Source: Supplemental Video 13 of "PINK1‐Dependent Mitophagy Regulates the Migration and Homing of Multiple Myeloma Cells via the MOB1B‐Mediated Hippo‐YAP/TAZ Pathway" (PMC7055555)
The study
The authors alter PINK1, a mitochondrial kinase that acts in mitophagy (removal of mitochondria by autophagy), in human myeloma cells and test cell migration, homing to bone marrow and tumour growth.

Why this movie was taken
It is one of three intravital movies comparing MM.1S cells carrying empty vector, PINK1 overexpression, or PINK1 overexpression followed by PINK1 shRNA. This is the third condition, labelled "Rescue". Cells were stained with the lipophilic dye DiR (shown blue) and injected into the tail vein of an immunodeficient NSG mouse. The calvarial bone marrow of the anaesthetised mouse was filmed by confocal microscopy about 2 h later (through intact skull per the methods; a thinned-skull window per the legend). The paper also describes FITC-dextran in vessels (green), but no green is seen in the two frames supplied. Single panel; printed labels mark the central vein (bottom centre) and the lateral regions (upper left and right). Scale bar 100 µm. No clock is printed; the frame interval is not stated.

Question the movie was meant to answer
Where in the field are labelled cells seen, how many are there, and do they move or stay in place?

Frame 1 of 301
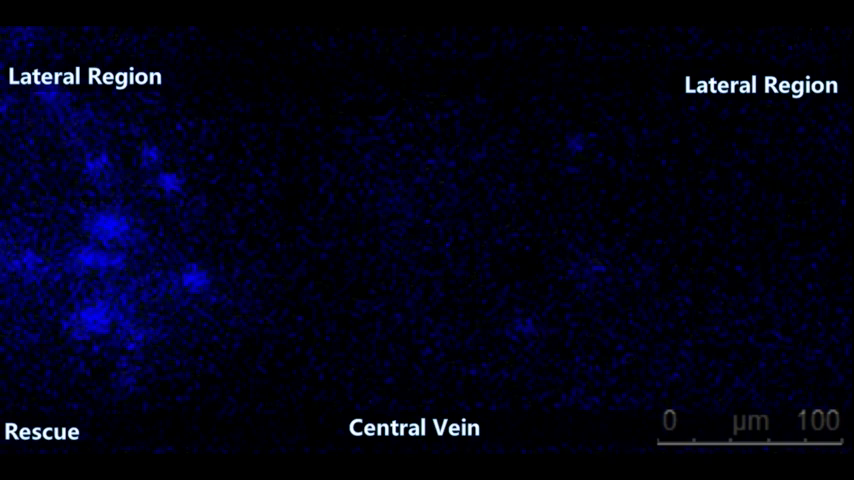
The system is the marrow of the mouse skull, where human myeloma cells arriving in the blood can lodge. In other work, such cells slow and stick in the marrow's thin-walled sinusoids through selectins and the integrin VLA-4, then cross the endothelium toward CXCL12 made by the stroma. Migration of this kind needs actin remodelling and energy, so a kinase that governs mitochondrial quality could plausibly influence it. These MM.1S cells overexpress PINK1 and also carry PINK1 shRNA, which tests whether lowering PINK1 again reverses the effect of overexpression on homing. DiR sits in cell membranes, so it reports where cells are, not PINK1 level or mitophagy.

About two hours after injection, labelled cells have already reached this marrow, unevenly: roughly seven or eight DiR-positive spots gather in one lateral region, while the opposite side holds only two or three faint candidates and the area by the central vein has no clear cell. Compact spots about 15 µm across fit single myeloma cells; broader, hazier ones may be small groups or cells out of focus. Without visible vessel dye, I cannot tell whether these cells are still inside sinusoids or have crossed into the marrow. Whether they are held in place or moving needs later frames.

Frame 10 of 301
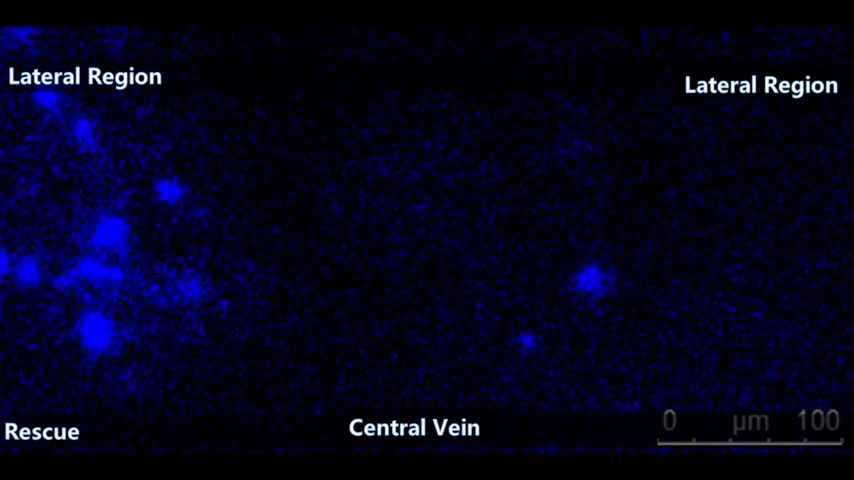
Most of the myeloma cells in the crowded lateral region are held in place: the four or five brightest keep their spacing, and the few micrometres they shift are shared with cells on the opposite side, so the tissue moved rather than the cells crawling. This fits firm attachment to vessel wall or stroma, possibly through VLA-4, although wedging in a narrow sinusoid would look the same.

Several DiR spots sharpen together while two small neighbours and the crowded region's inner-edge cell fade, most simply because the focal plane moved deeper or shallower. The cell now obvious on the sparser side brightened gradually at one spot, so it probably came into focus rather than arriving, and a faint candidate below it is now a compact cell. Counts therefore depend on depth. Brief thin streaks about 30 µm long on that side may be labelled cells carried past in blood during the scan, but noise is possible.

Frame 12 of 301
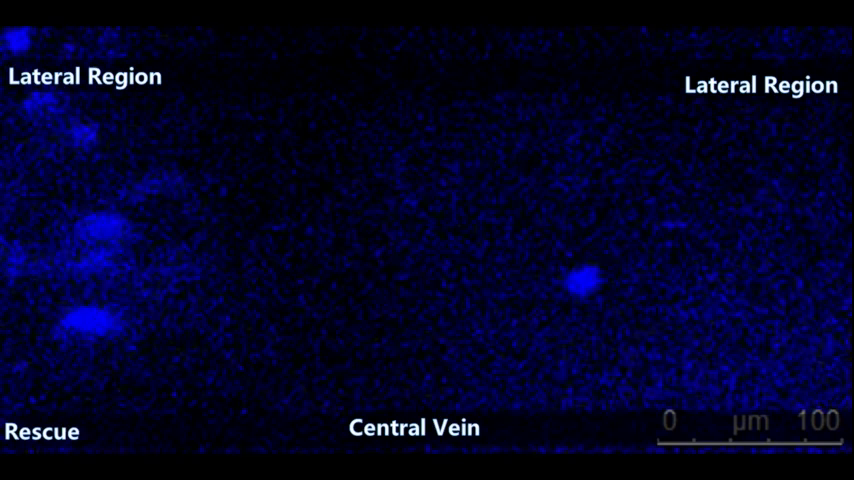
The myeloma cells remain lodged, and what changes is probably the plane through the marrow rather than the cells. After almost no difference, most of the crowded lateral group dims in a single step: the cell nearest the middle of the field and those at the outer edge fade to haze, while the topmost cell and the one on the sparser side become more compact. Cells detaching into blood would be expected to leave one by one, so a simultaneous change across separate sites fits breathing or refocusing better.

The two brightest cells in the crowded group and the cell on the opposite side shift about 5 µm the same way, again pointing to tissue motion. The two crowded-side cells also look wider and flatter, which could be spreading on endothelium but is more likely scan distortion or defocus, given how abruptly it appears.

The small spot near the sparser-side cell is gone. It may have left focus or been released; its return at the same site would favour focus.

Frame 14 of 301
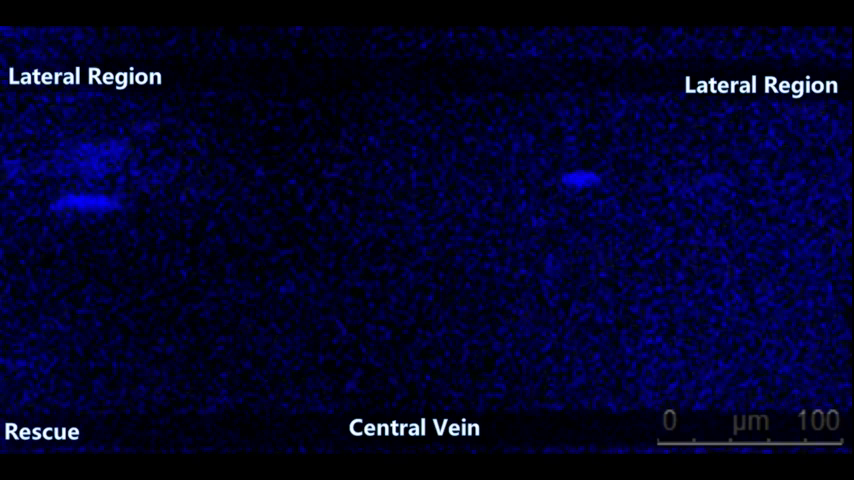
The marrow itself appears to have moved, carrying its lodged myeloma cells with it. After no visible change, the brightest crowded-side cell and the cell on the opposite side jump about 64 and 55 µm in the same direction in one step, away from the central-vein label, while the distance across the field between them stays the same. Independent crawling or release into blood would not keep such widely separated cells matched, so a deep breath, body movement or stage shift is more likely.

Both cells look about half as tall, and the gap between the bright crowded-side cell and its hazy neighbour shrinks by about half too. That shared squeeze indicates tissue moving during the scan, and it strengthens the earlier view that flattening is distortion, not spreading on endothelium.

The three upper crowded-side cells are no longer visible, probably carried out of view or focus, though release cannot be excluded. The drop in count is therefore no evidence of weaker retention.

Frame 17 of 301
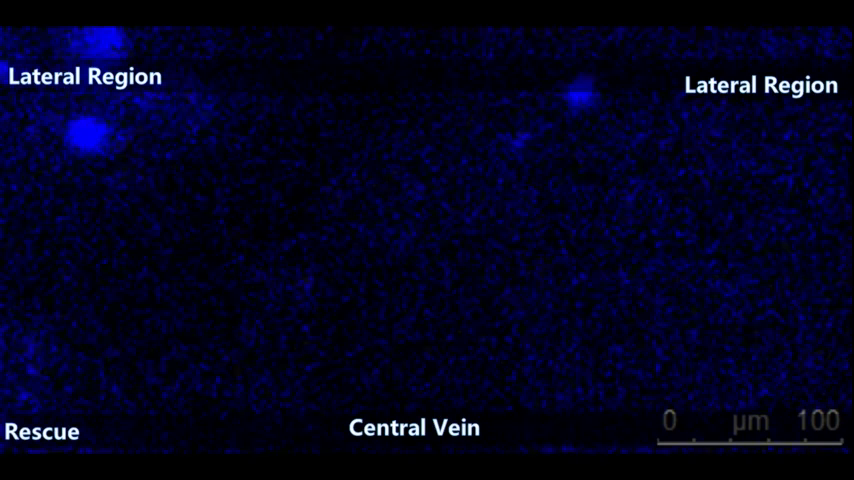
The marrow shifts again and its squeeze is largely released, while the lodged myeloma cells stay attached to it. In one step the brightest crowded-side cell and the cell opposite move about 37 and 47 µm farther from the central-vein label, keeping their separation across the field. The crowded-side cell is round again, about 20 µm across, and the gap to its upper neighbour nearly doubles to about 50 µm. A cell rebounding from spreading would not reset its neighbours' spacing, so the flattening was scan distortion. The tissue has not sprung back, which makes a single breath less likely than a stage or head shift.

The small spot lost earlier on the sparser side is probably back: a faint spot lies about 41 µm from the larger cell in the direction the small one held before, when the two were about 47 µm apart, and the slightly shorter spacing fits the remaining squeeze. The hazy upper neighbour and a spot at the outer edge also brighten where this stretch predicts them, all favouring refocus over release. The preceding frames repeat the same background speckle, so their stillness reflects one repeated scan, not evidence of retention.

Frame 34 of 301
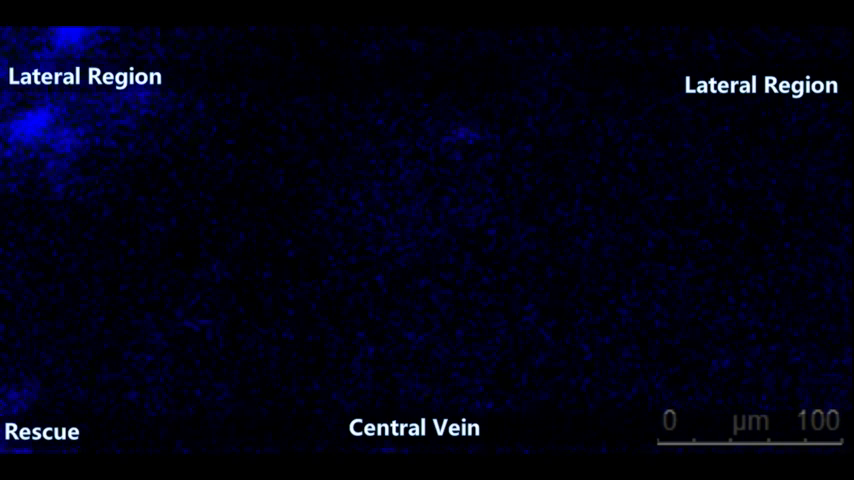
The myeloma cells stay lodged while the plane through the marrow probably drifts, before the tissue shifts again. For most of the interval the brightest crowded-side cell and the small spot on the sparser side hold their positions as the background speckle changes, so this stillness, unlike the earlier repeated scans, does support retention. The larger sparser-side cell fades over several frames without leaving its site. Meanwhile haze builds on the inner side of the bright cell, a neighbour toward the midline comes into view and stays through most of the interval, and DiR signal strengthens at the crowded side's outer edge nearer the central-vein label. Bleaching would not brighten some cells while others dim, so a change in depth fits best; the haze is probably neighbouring cells out of focus, though spreading of the bright cell cannot be excluded.

In the last step, the bright cell and the small spot both move about 30 µm sideways, keeping their separation, so the tissue moved. The faded cell's loss therefore does not show release. The small spot's persistence makes it a likely lodged cell.

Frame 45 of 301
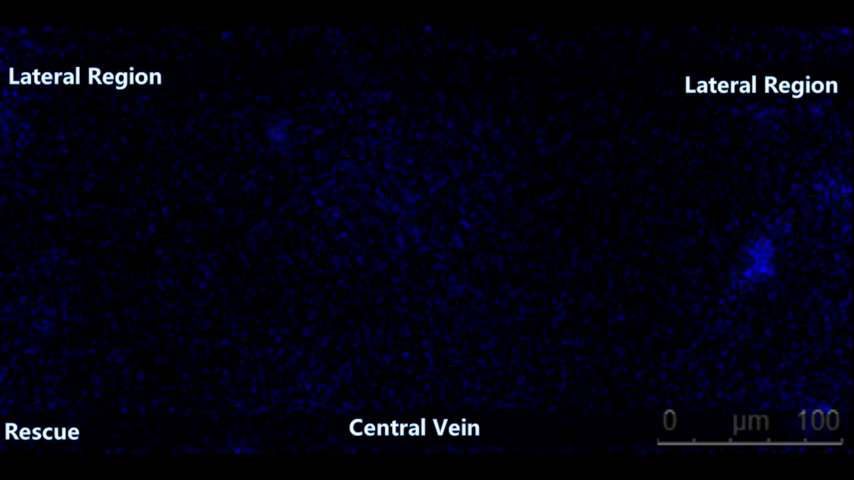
The marrow slides sideways and carries its lodged myeloma cells with it, so cells leave and enter the field without homing or detaching. The small sparser-side spot moves about 100 µm toward the formerly crowded side: quickly at first, then a near pause, then on again. The bright crowded-side cells pass out of the field in the first step, and a faint neighbour follows the same path before it is lost at the edge.

A DiR-positive cell enters from the opposite margin and then matches the small spot, both moving roughly 35–40 µm after the pause with nearly constant separation. It was probably lodged just outside the field already. Stop-and-go motion in one direction suggests stage movement or a slipping head more than breathing. The printed labels therefore no longer mark the same tissue, and the emptied crowded side says nothing about retention.

A single streak about 30 µm long near the midline may be a cell carried in blood, though noise remains possible.

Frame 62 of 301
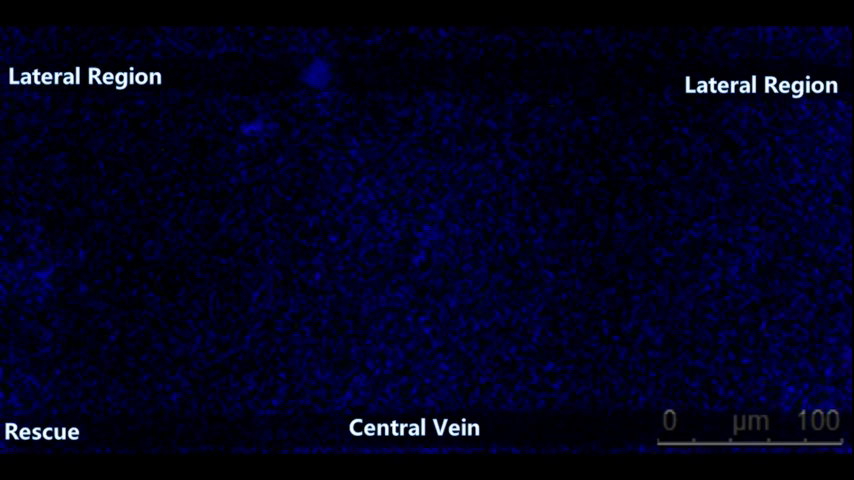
Labelled myeloma cells are probably still passing through the central vein while others stay lodged. The small spot and the cell opposite first shift about 8–12 µm together as the tissue slide ends, then both hold position. Against these fixed cells, six flattened DiR streaks about 16–28 µm long and one rounder body about 27 by 22 µm appear in four successive views. Each is seen once and stands well above the speckle, so noise is now an unlikely explanation. All lie within a strip about 110 µm wide in line with the central-vein label, as expected of cells caught by a few scan lines while a large vessel carries them; without visible vessel dye, flow and its direction remain unproven. The round body could be a small cluster or a brief stall, but its absence afterwards argues against stable arrest.

Later, the lodged cell opposite fades in place while a larger cell sharpens from haze beside the small spot. It lies about 46 µm from that spot in the same direction as the larger sparser-side cell did before the slide, so it is most likely that same cell returning to focus. The opposite change in the two cells fits a shift in focal depth better than release and new homing.

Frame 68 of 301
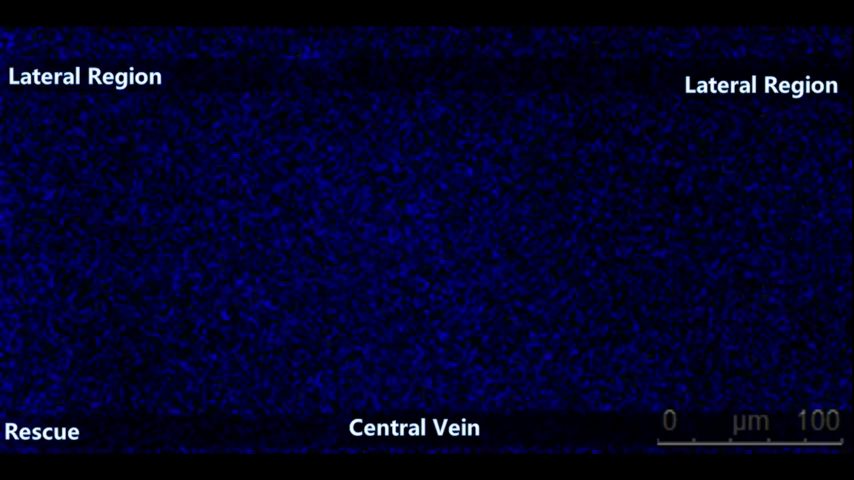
The marrow probably moves out of the imaging plane again, so its lodged myeloma cells drop from view without evidence that they let go. The small DiR spot and the hazy one at the margin of the formerly crowded side vanish in the same step, while the largest cell, about 15–20 µm across, stays and shifts only about 5 µm toward the central-vein label. Its sharp bright lower rim is not polarised membrane, because it lies exactly where the cell emerges from a dimmed strip of the image.

That cell then disappears in one step too. By the end only a faint haze lies about 12 µm from its old site, which could be the same cell returning out of focus, though the haze is barely above the speckle. Loss within two steps at separate sites fits a depth change better than release, but release cannot be excluded. Much of the apparent stillness is repeated scans, so this near-empty field measures neither retention nor homing.

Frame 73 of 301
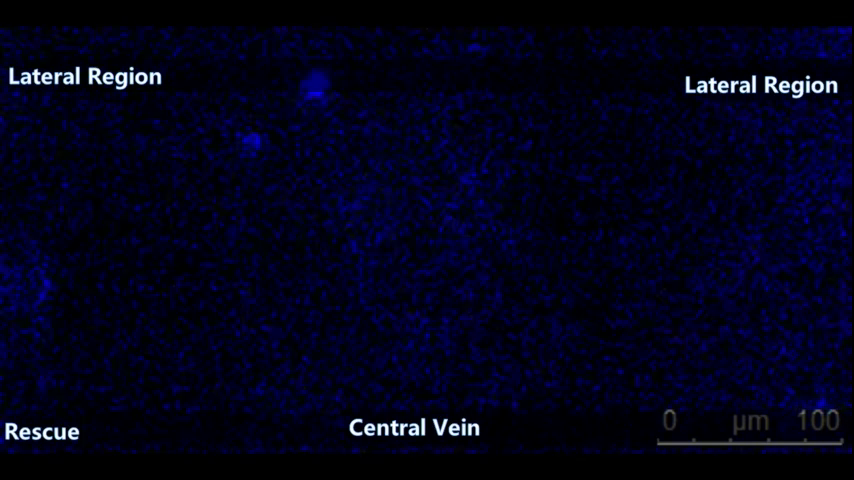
The marrow probably drifts back into the imaging plane, bringing its lodged myeloma cells back into view in roughly the reverse of the order in which they were lost. The largest cell returns first, about 16 µm from the faint haze on the side toward the central-vein label, at or near its old site. It then tightens from about 20 to 15 µm across while moving only 2–3 µm, which fits coming into focus better than crawling or rounding up.

Next, a compact DiR spot about 10 µm wide appears roughly 45 µm away, and haze strengthens at the margin of the formerly crowded side. These are probably the two cells that vanished together earlier: the small spot has the same distance and direction from the largest cell as before the loss, which makes a chance new arrival in blood unlikely. Recovery of several separate sites strengthens the depth explanation and weakens release. Repeated scans leave only two real updates here, so these cells' retention is supported but not timed.

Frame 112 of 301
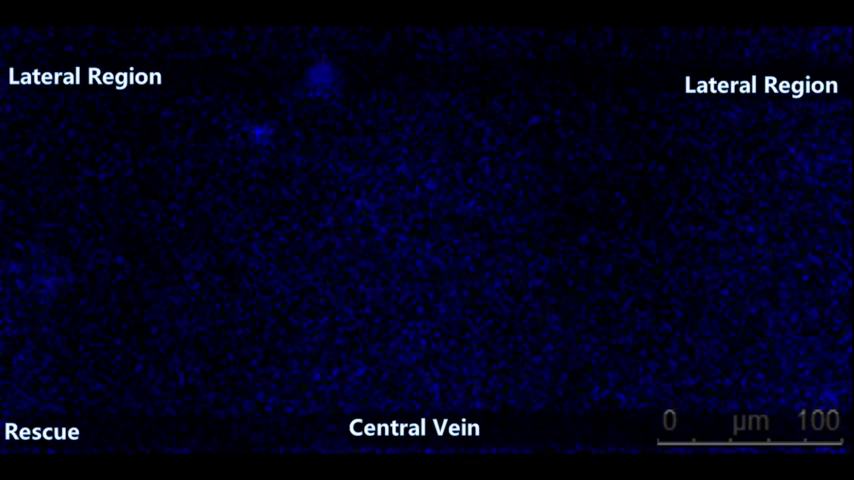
The myeloma cells remain lodged while the marrow probably moves through the imaging plane and back. The largest cell and the haze near the formerly crowded side fade as a DiR-positive patch brightens on the opposite side, at the site where the opposite cell faded earlier; the patch then dims as both reappear. Separate cells would hardly swap by release and re-homing, so different depths explain this better.

The small spot stays detectable throughout, making it a likely lodged cell rather than one passing in blood. It and the returned large cell end about 7 µm farther from the central-vein label, still roughly 46 µm apart, so the tissue shifted rather than either cell crawling. The patch, about 25–30 µm long, keeps nearly the same place; it may be a small group or a defocused cell, and its changing outline is too close to the speckle to show protrusion.

Meanwhile other labelled cells probably keep crossing in the central vein. At least six flattened bodies, about 16–23 µm long, appear in five separate views spread over most of the interval, each once only and all within a strip about 75 µm wide in line with the central-vein label.

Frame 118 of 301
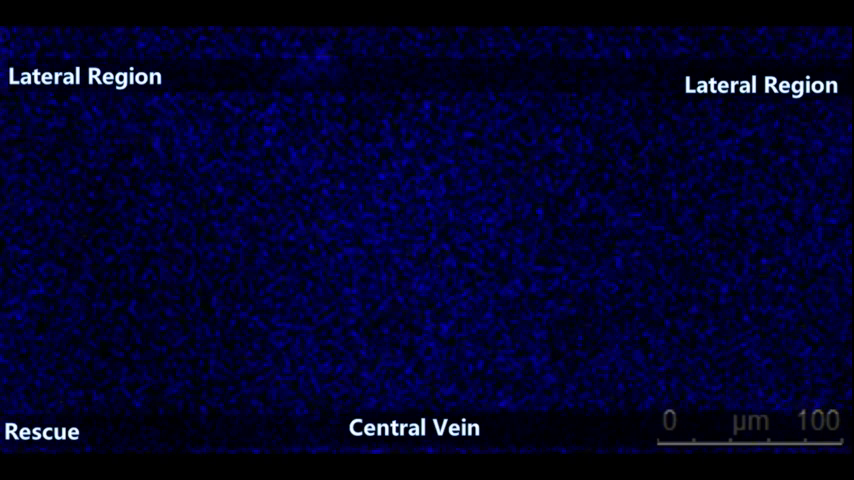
The marrow probably drops out of the imaging plane again, and the myeloma cells fade from view with no sign of release. The small DiR spot and the haze at the margin of the formerly crowded side vanish together, while the largest cell stays and shifts about 4–5 µm toward the central-vein label. It then disappears in one step, leaving a thin trace and finally a faint haze roughly 11–16 µm from its last site, away from that label. The trace is probably the cell's defocused remnant: it lies where the dimmed label strip ends, so I would not read it as a cell passing in blood.

The sequence matches the loss about 50 frames earlier in order, small shift and end state, yet the speckle is entirely different, so this is a second real excursion. Background also brightens two- to threefold at its height, as it did when the marrow first jumped and at the earlier loss. A long rest broken by a brief, recurring excursion is what breathing would do; in other living mice, breathing shifts imaged brain and spinal cord (PMC3543396). With only three real image updates here, the near-empty field measures neither homing nor loss.

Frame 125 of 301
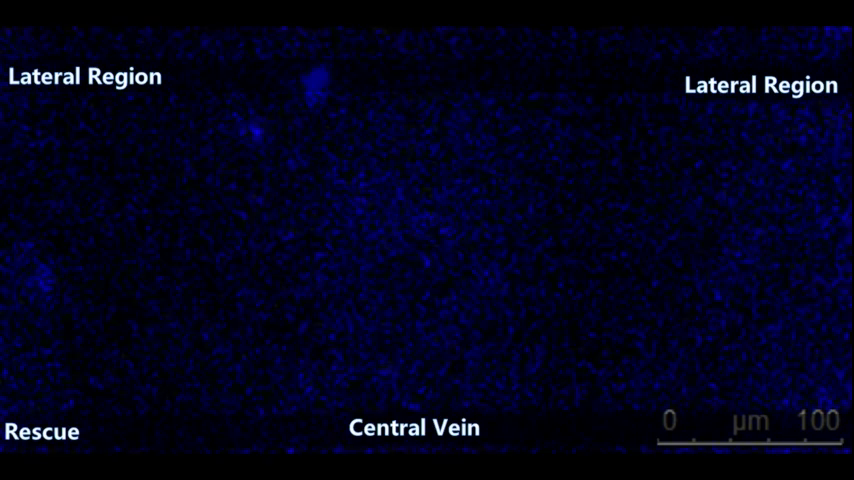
The marrow probably comes back into the imaging plane, and the lodged myeloma cells reappear at their old sites. The largest cell returns first, about 10 µm from the faint haze toward the central-vein label, with weak haze at the margin of the formerly crowded side. The small DiR spot follows about 42 µm from it as the margin haze brightens. Three separate cells recovering the same arrangement fits refocusing far better than release and re-homing.

The order matches the earlier recovery about 50 frames before, in new images, so the same cells have now survived two excursions at the same sites. That strengthens the case for retention, and the background falling again as they return fits the end of a breath.

At the end the largest cell lengthens from about 16 to 20 µm toward the central vein, with a ragged lower end. This could be a short protrusion, but its body moves only about 2 µm and one update near speckle level cannot separate that from defocus or scan distortion.

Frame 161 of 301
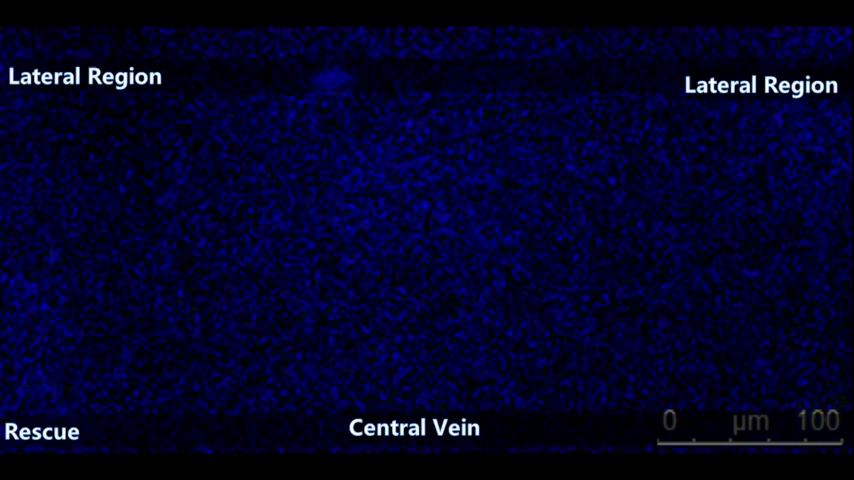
The myeloma cells stay lodged while the marrow probably moves through the imaging plane and back. The largest cell and the haze near the formerly crowded side fade as a DiR-positive patch emerges gradually on the opposite side, with a second small spot beneath it. The patch is most compact midway, about 30–35 µm long, then broadens and dims; its tapered end, visible only briefly, is weak evidence of a protrusion. The small spot persists beside the dimmed large cell, and it and the patch creep about 3–6 µm the same way, so slow tissue drift explains this better than crawling. One clear streak about 14 µm long near the central-vein label, seen once, is probably a cell passing in blood.

Towards the end the exchange reverses in stages: the largest cell brightens again while the small spot is still present, the patch fades, and finally the small spot drops out and the largest cell looks flattened, about 9 µm from its old site, as the background brightens. Staged loss and return at separate sites fits a sweep through depth, not release, and scan distortion or the dimmed label strip could produce the flattening. The same cells trade places as about 50 frames earlier, in new images, so this repeat independently supports retention and suggests a regular movement such as breathing.

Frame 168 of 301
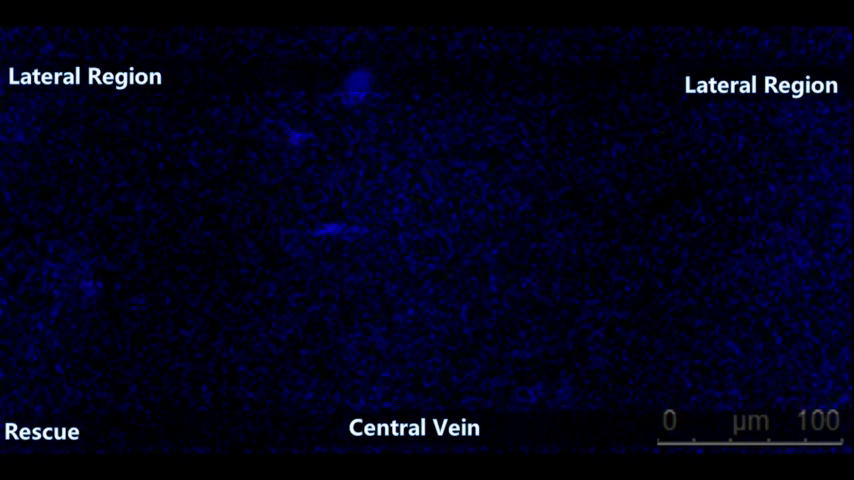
The marrow probably passes out of the imaging plane and back again, and the myeloma cells reappear without needing to detach or re-home. The largest cell fades to a thin haze about 6 µm farther from the central-vein label, then returns and shifts sideways about 7 µm per update, standing taller again, so its flattening was not spreading. The small DiR spot follows about 44 µm from it, close to its earlier spacing, and a weak spot returns near the margin of the formerly crowded side. Both cells of the pair end about 14 µm farther toward the opposite lateral region than before the excursion, so the tissue slid and carried them.

A flattened streak about 30 µm long appears in line with the central-vein label and stands clear of the speckle, as a cell caught in passing blood would; a cell at the edge of focus remains possible.

This is the third loss and recovery at 45–50-frame spacing. Because each is a fresh set of images, breathing is the leading explanation, and each return of the same pair at the same spacing adds evidence that these cells are held.

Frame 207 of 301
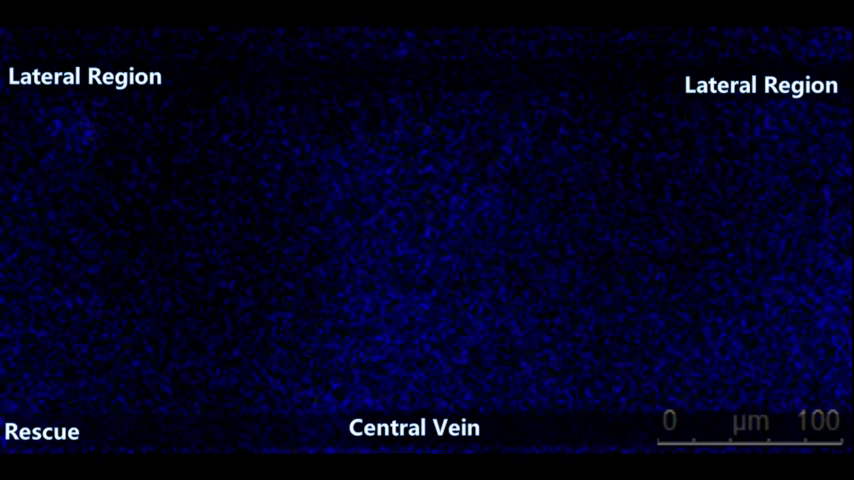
The myeloma cells stay lodged while the marrow drifts through the imaging plane, and then the tissue jumps and carries them with it. The largest cell fades as the DiR-positive patch emerges opposite, is most distinct midway, then turns hazy. The small spot dims but persists, and both creep roughly 7–10 µm away from the central-vein label, so slow tissue drift fits better than crawling.

Against these fixed cells, four flattened streaks about 14–30 µm long and one fuller body about 22 by 15 µm appear in separate views, each gone at the next. All lie between the small spot and the patch, in line with the central-vein label, so they are probably cells carried in the central vein.

Near the end, the patch and the spot beneath it both move about 70 µm farther from the central-vein label within three updates, their spacing squeezed and then restored, much as in the first jump of the marrow. The small spot and largest cell would be carried past the edge of the field by the same shift, so their disappearance is not release. In the last view the patch and its companion also fade as the background brightens, at the point in the cycle where earlier excursions dimmed these cells. Only faint haze remains on the formerly crowded side, and this empty field is not a homing count.

